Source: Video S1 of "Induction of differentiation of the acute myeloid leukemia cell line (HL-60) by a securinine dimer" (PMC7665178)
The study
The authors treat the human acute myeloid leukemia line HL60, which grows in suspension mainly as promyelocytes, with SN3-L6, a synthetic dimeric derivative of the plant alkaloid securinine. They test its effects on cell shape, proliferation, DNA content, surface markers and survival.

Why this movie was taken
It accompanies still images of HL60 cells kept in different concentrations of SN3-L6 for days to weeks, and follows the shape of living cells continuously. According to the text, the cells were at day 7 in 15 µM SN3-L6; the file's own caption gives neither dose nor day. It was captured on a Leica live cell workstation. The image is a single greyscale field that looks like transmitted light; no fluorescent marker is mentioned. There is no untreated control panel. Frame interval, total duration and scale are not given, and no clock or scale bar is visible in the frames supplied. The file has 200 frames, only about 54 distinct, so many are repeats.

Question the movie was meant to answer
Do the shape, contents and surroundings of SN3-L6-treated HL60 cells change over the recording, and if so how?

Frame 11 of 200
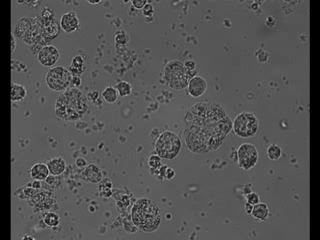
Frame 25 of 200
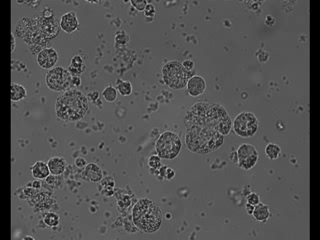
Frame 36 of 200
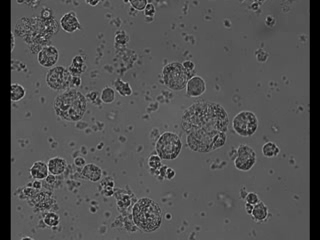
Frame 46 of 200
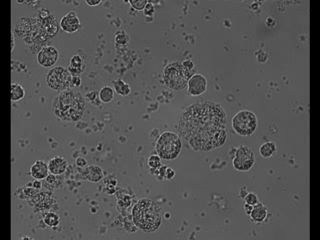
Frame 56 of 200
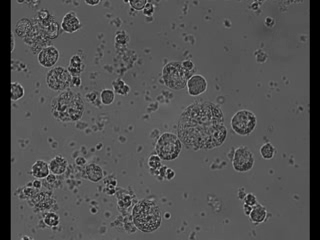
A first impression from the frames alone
A loose granular clump drifts away from beside the lower cluster, changes from bright to dark dots, and comes to rest as an elongated strand. Seen in frames: a blurred bright patch lies next to the lower cluster at about 6-28. It moves steadily away from the cluster, resolves into fine bright dots by about 56-81, almost vanishes at about 101-112, reappears as dark dots at about 118-123, and then stays nearly still as a strand to the end. Its drift slows as its contrast reverses. Optics: such a reversal is expected when small objects cross the focal plane. Inference: a clump of particles is sinking out of the medium onto the substrate. The notes missed this, and it changes the answer about surroundings: particle groups can appear near cells by sedimentation, with no cell releasing them locally. The clump could still have detached from the lower cluster just before it became visible, and its source would then matter, for example platelet-like particles or apoptotic bodies. Its final form resembles the older strand beside the cell below the round neighbour, so that strand may have arrived the same way.

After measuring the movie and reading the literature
One drifting clump of particles settles near cells
In one movie of drug-treated leukemia cells, one loose clump of tiny particles drifts with the slow flow of the medium, passes through the focal plane and stops on what appears to be the dish, and another blurred object shows that something merely passing a cell cluster can look as if it came out of it.

HL60 cells treated with the securinine dimer lie among small particles, which the authors read as granules liberated by the cells. One clump seemed to leave a small cluster, reverse contrast and stop. The event is real and is best read as ordinary settling from moving medium, but height, particle identity and origin cannot be tested here: there is no z-stack, label, clock or earlier footage.

The movie holds 40 real exposures. Across them the clump moves about 47 pixels left and 14 down, slowing from 2.6 pixels per exposure to zero. Its grains are bright, nearly vanish around frame 106, return dark, and lie still from about frame 156; a second analysis window agrees. Meanwhile 112 of 112 fixed specks keep their dark contrast, so the field was not refocused. That the clump sank is an inference from the combined reversal and slowing.

It shares its direction with its surroundings. Automatic linking without a preferred direction found 12 bright tracks longer than 12 pixels, 11 of them left and down; shuffled time gave none. Merging duplicates leaves 9 objects, all leftward. This indicates slow flow. The full landing, however, appears in only 1 of 3 granular clumps. Clump E slows and fades by about frames 101-111 without a visible dark resting form, and clump F is still bright and drifting, without slowing, at the end. A small ring-like object also fails to slow.

Did the cluster release the clump? Its emergence at frames 1-26 is suggestive. The movie offers one control: a blurred ball enters from the right edge, meets the same cluster and appears on its left at frames 186-196. It is hidden for two exposures, so its continuity rests on path and timing. For the clump, extrapolation gives a position already over the attached patch at frame 1. The patch stays sharp and attached, which favours overhead passage, but detachment remains possible at about one in five.

The paper describes the video as granule flow and liberation, and none of its eight figures shows how particles arrive. Settling of particles and agglomerates in culture medium is well established (PMC3012653), and debris contaminates platelet-like particle preparations in another line (PMC12730508).

What remains is a caution limited to this recording: one particle group reached its resting place by drift, and one passing object mimicked release, so proximity to a cell is not by itself proof of local release. It does not refute release by other cells. A z-stack, a longer lead-in and CD41, Annexin V and DNA labels would decide.

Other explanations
1. Detachment from the lower cluster at or before frame 1, followed by drift and settling (about 20-25%). For: overlap with the attached patch in frames 1-11, granular texture, no clump seen approaching. Against: the clump is blurred on leaving while the patch stays sharp and attached; it follows the common flow; C mimics such an exit, 1 of 1. Not excluded.
2. Neutrally buoyant clump carried by a current with a vertical component, then sticking (about 10%). For: F and R keep drifting without landing. Against: stays down and still for nine exposures (156-196). Without z data this differs little from settling.
3. Two different objects (<3%). Against: continuous position and outline in consecutive exposures; the join is weakest at 101-111, where contrast is lowest.
4. Global focus change or compression (<2%). Against: 112 of 112 specks unchanged.
5. Active crawling (<3%). Against: direction shared with 8 other objects.
6. Change of the particles themselves (refractive index, lysis, activation) giving the reversal (about 3%). No label; the simultaneous slowing favours height.

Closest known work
Nearest opened: PMC3012653 (ISDD, passages). Same: particles and agglomerates settle and diffuse through culture medium onto cells; the authors take steps to limit thermal convection. Differs: engineered nanoparticles, no cell-derived clump, no contrast reversal.
PMC7665178 (source, opened in full): same movie; attributes granules to release; no settling reported.
PMC12730508 (opened, passages): MEG-01 platelet-like particle preparations contain nuclear fragments and debris; same caution on identity, different line, no live settling.
PMC6760235 and PMC3104330: search results only, optics leads, not opened.
What is left as new: only the documentation of one settling clump in this movie and of one passing object that mimics release. No new mechanism. Searches in checks listed no such report; they match titles and abstracts only.

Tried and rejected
First script failed on a missing module. First clump tracker jumped to the cluster (discarded). Seeds D, I, K and F in a check locked onto cells or debris; R's and one F position in a check are unreliable. Corrected on checking: I had written that E merges with debris and stops by frame 71; it continues to about x=90 at frame 96 and fades by about 101-111, with no dark resting form found. Blur width did not order objects by speed, so no speed-height law is claimed. The linker splits some objects into two tracks and missed the bright core of C (its ring was found). Repeated frames, stage drift and refocus were tested and rejected. Release by the cluster could be neither shown nor excluded.

